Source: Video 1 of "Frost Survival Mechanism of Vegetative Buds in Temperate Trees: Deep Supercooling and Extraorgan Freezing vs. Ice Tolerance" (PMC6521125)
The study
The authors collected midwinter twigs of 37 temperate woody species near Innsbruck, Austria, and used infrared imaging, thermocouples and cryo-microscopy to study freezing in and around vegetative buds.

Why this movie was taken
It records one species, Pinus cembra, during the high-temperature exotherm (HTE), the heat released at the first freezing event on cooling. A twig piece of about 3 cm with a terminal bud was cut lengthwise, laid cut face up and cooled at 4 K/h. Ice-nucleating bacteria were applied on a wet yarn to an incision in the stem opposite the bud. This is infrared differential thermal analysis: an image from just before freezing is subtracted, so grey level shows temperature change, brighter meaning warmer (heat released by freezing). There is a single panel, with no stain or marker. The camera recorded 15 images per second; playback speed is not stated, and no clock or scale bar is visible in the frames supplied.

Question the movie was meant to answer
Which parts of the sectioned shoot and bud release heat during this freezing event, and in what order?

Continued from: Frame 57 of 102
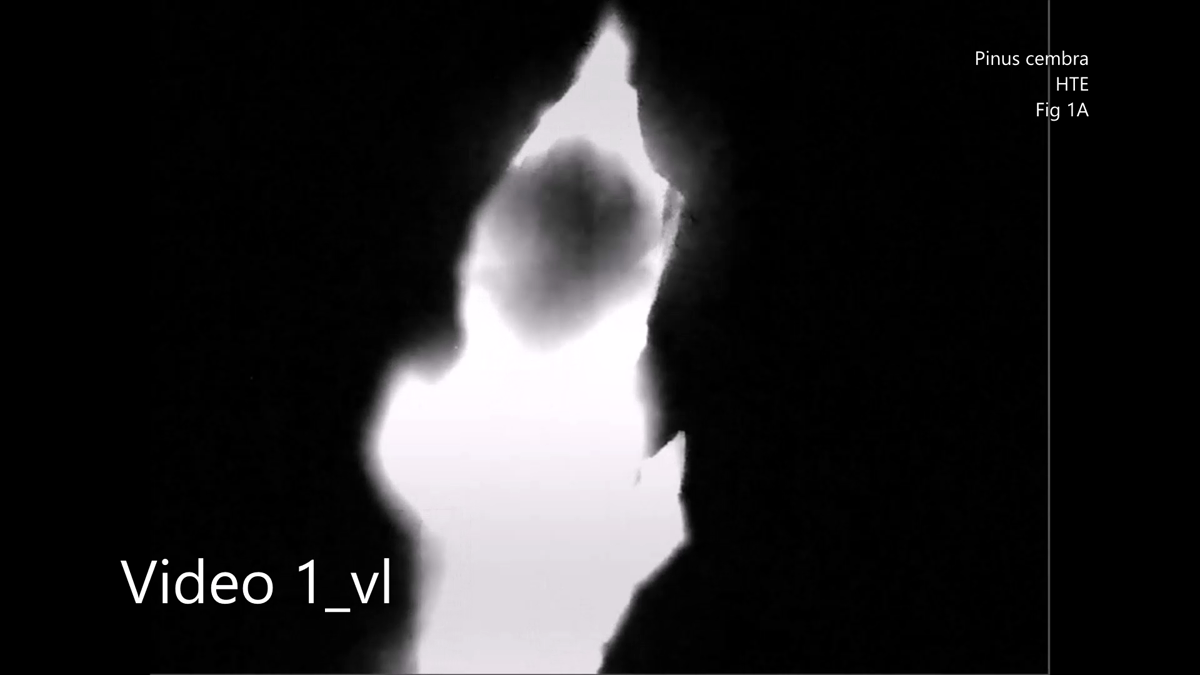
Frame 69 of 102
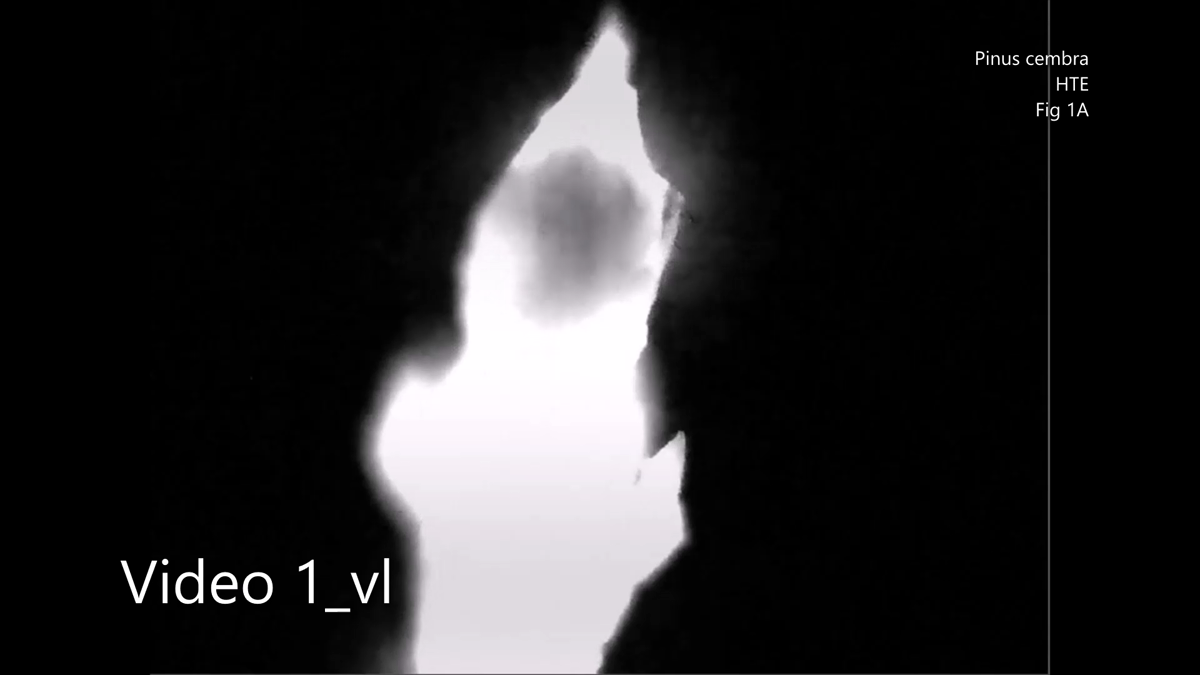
The embryonic shoot keeps taking up heat from the surrounding ice, and probably still holds liquid water. Its cool core brightens steadily from dark to mid-grey and becomes more even, with no flash or front crossing it, and its lower end and upper rim draw in only slightly. The core warms in step with how sharply temperature still varies across it, as conduction predicts, although the smaller difference now makes slow freezing there harder to rule out.

On the flank opposite the projection, the lower part becomes fully bright and cuts into the cool region with a fairly distinct edge, while tissue just above stays grey. That flank gains less than the core over the interval and levels off at the display's upper limit, so the edge is probably a smooth gradient clipped by saturation. It need not mean that inner scales are freezing late.

The thin strip on the other margin stays dim, consistent with dry scale.

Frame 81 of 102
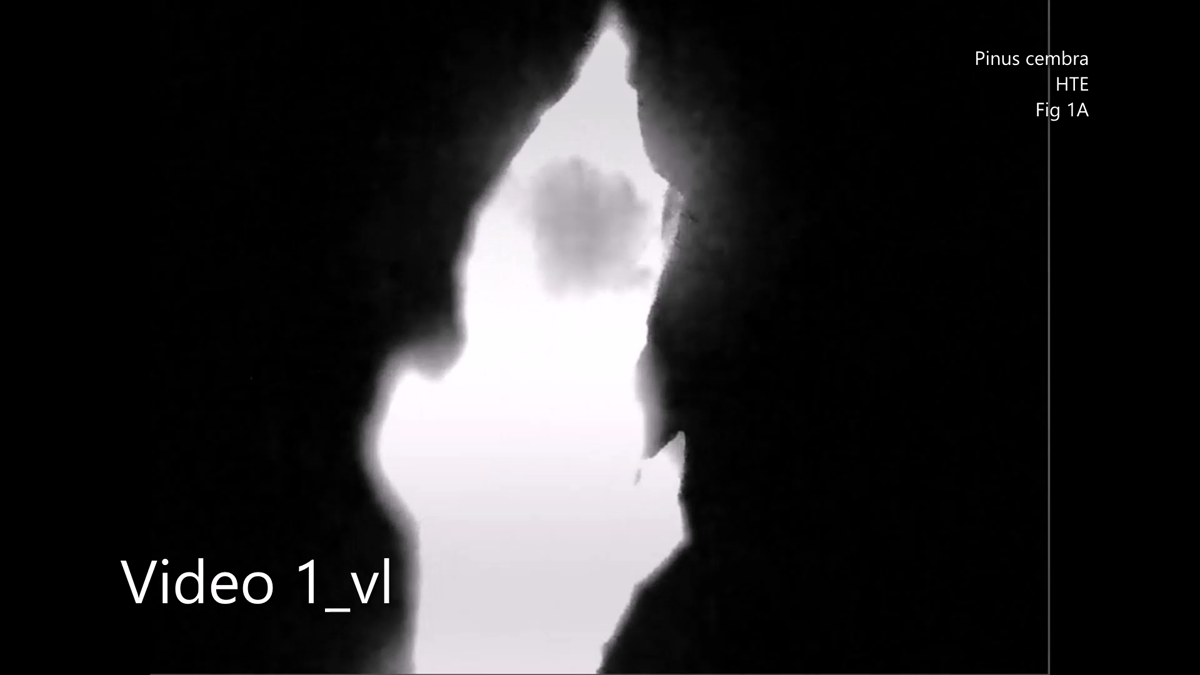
The embryonic shoot continues to be warmed by the frozen tissue around it, now more slowly as the difference shrinks. Its core brightens evenly from mid-grey to light grey, and no flash or front crosses it. A slowing rise fits conduction into a shoot that may still be supercooled. The stem and scales are already at the display's upper limit, so how far the core remains below them cannot be read, and a weak exotherm inside would be hard to detect. The best evidence that ice was held back remains the earlier halt of the warm dome below the shoot.

Its lower end draws in gradually, next to the broad frozen axis that supplies heat there. On the flank opposite the projection, the grey tissue beside the upper core gradually merges with the bright margin. Late freezing of inner scales is still possible, but this slow fading fits conduction at least as well. The edge lower on that flank moves in only slightly, leaving a compact, lobed core. Its lobes may follow primordia or scale bases, though the image cannot identify them.

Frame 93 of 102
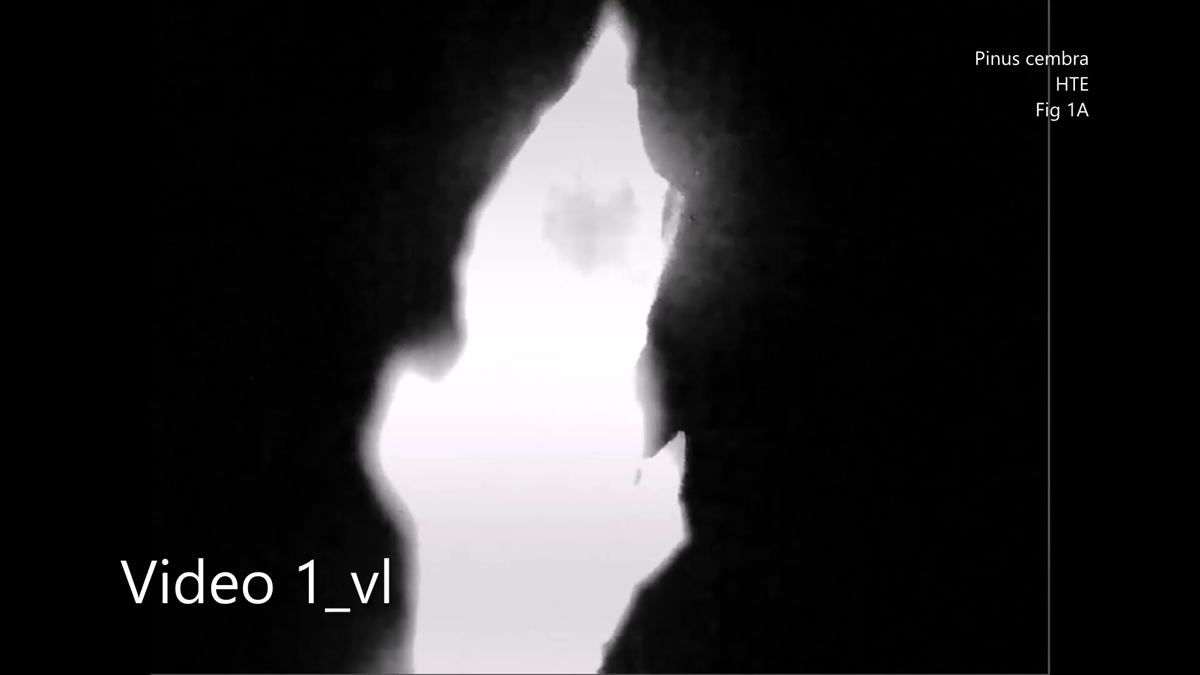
The embryonic shoot is still being warmed, with no sign of a freezing front, and its core has come close to the display's upper limit. The core fades steadily to a faint patch and shrinks from its lower end and sides, while the upper rim becomes notched. No flash crosses it, which fits conduction into tissue that may still be supercooled. It is not seen to become warmer than its surroundings, but they are saturated, so an overshoot could not be displayed and slow freezing inside is not excluded.

The lobe low on the projection's side separates as a small faint spot, so the outline follows temperature as much as anatomy, which weakens my suggestion that the lobes mark primordia or scale bases. The last place to warm still lies within the shoot, where heat must arrive from ice on all sides. The stem and tip cap show no new freezing, and the thin strip beside the core stays dim.

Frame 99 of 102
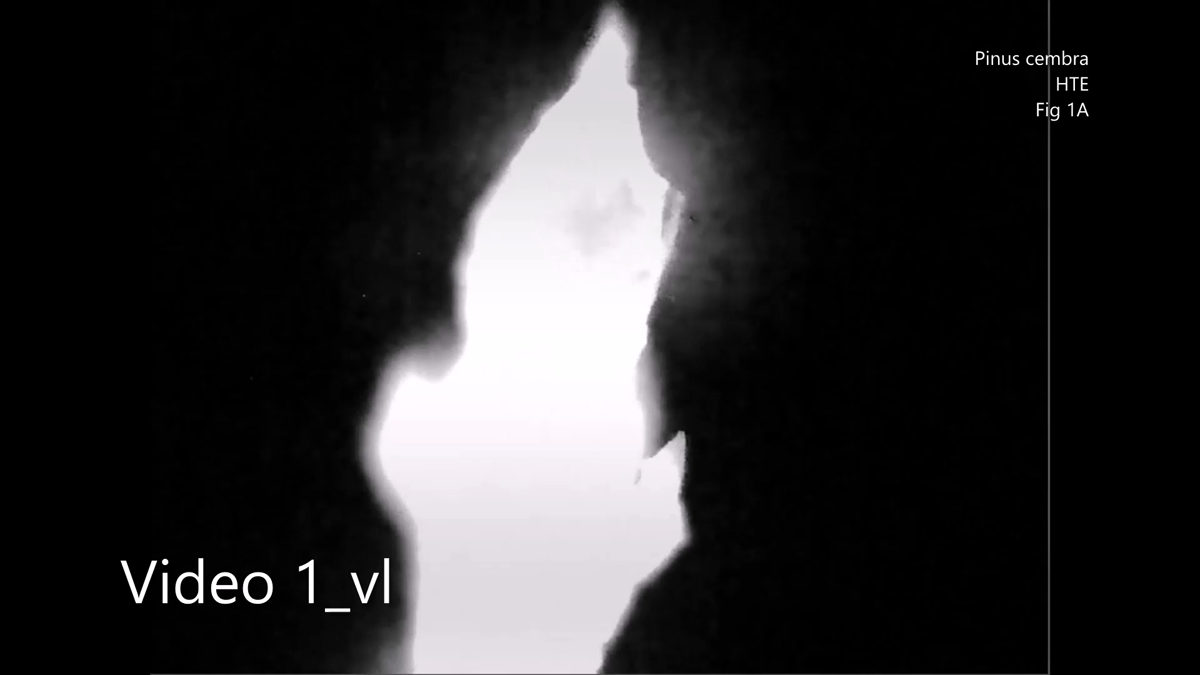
The embryonic shoot loses almost its last visible difference from the frozen tissue around it, still without a freezing event that can be seen. Its core continues to fade without a flash or front, losing contrast first on the flank opposite the projection and lasting longest toward the projection's side. The warm-side loss matches the margin that filled in early, so heat probably still enters mainly from there. The small low spot on the projection's side persists.

The stem and scales show no new freezing and no visible cooling, although saturation would hide modest changes, including weak freezing in the shoot. Haze beside the upper bud widens, probably as heat passes to the surroundings.

Overall, heat appeared in the stem, then scale bases and the tip, with the shoot warming last. Conduction alone can explain that last warming, so the shoot may have stayed supercooled, but slow extracellular freezing, expected if this pine tolerates ice in its buds, would look similar. A separate exotherm on further cooling would show that it had stayed liquid; this movie ends before that could be tested.

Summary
Water in a supercooled shoot freezes where ice, once nucleated, can spread; its latent heat marks the route, and tissue behind a barrier can stay liquid. No clock is shown, so times are frame numbers. At frame 3 the shoot showed no coherent heat. By frames 7–11 two areas at the stem base were warming, probably as ice advanced around the pith. A separate crescent near the axis flashed at frame 13. By frame 21 heat occupied both flanks below the bud and tissue at its base, and by 33 it filled most of the axis, ending in a dome below the embryonic shoot, with horns along the lower margins. Upper margins were starting to warm by 33; scales at the tip formed a warm cap by 45. The embryonic shoot then warmed slowly from its edges inward and was close to the display's upper limit by 99. It showed no flash or front, so it did not freeze with the stem, and conduction can explain its warming. Whether it stayed supercooled or slowly took up ice is open: preliminary work found that Pinus cembra buds tolerate extracellular ice, unlike spruce and larch buds, which seem to supercool (PMC4249714).

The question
The movie answers this partly. The order of heat release is fairly clear: stem base (7–11), stem near the axis (13), both flanks and the bud base (21), central axis and lower bud margins (33), then tip scales (45). Some late freezing in the stem and inner scales is possible. The embryonic shoot showed no distinct exotherm: it stayed dark above a bright stem at 33, had a shrinking grey core at 69, and was barely visible as a faint patch at 99. Frame 33 is the strongest evidence that ice did not enter with the stem. For comparison, in the same study's recording of a low-temperature exotherm in Acer platanoides, a bright spot appears inside the bud and expands; nothing like that is seen here. The frozen tissue is saturated in the display and the grey scale is rescaled early on, so slow freezing in the shoot could be hidden. Grey level alone cannot identify tissues or follow ice below the cut face.

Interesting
1. The axis heat stopped in a dome below the embryonic shoot while other parts kept freezing (33–45). In Norway spruce a crown tissue there blocks ice, but pines are reported to lack it (PMC5725666). I am fairly confident that the fast front halted, much less so about a structural barrier; the tissue above may only admit ice slowly. Checking the embryonic shoot for ice by cryo-microscopy soon after this event, and recording on to lower temperatures for a second exotherm, would separate supercooling from ice tolerance.

2. The tip scales froze while the margins below were still mostly cool (33–45). Ice may have travelled through hidden scales, or nucleated separately at the tip. The order is clear; the route is uncertain. Infrared views of both faces, and buds with a water-repellent block across the scale bases, could separate these.

3. The last cool core lay toward the projection's side, beside a strip that stayed dim (57–99). Drier scales there may supply less heat, or scales opposite may supply more. Confidence is low, because uneven cutting could do the same. Comparing many buds, with scale water content and cut thickness measured, would help.

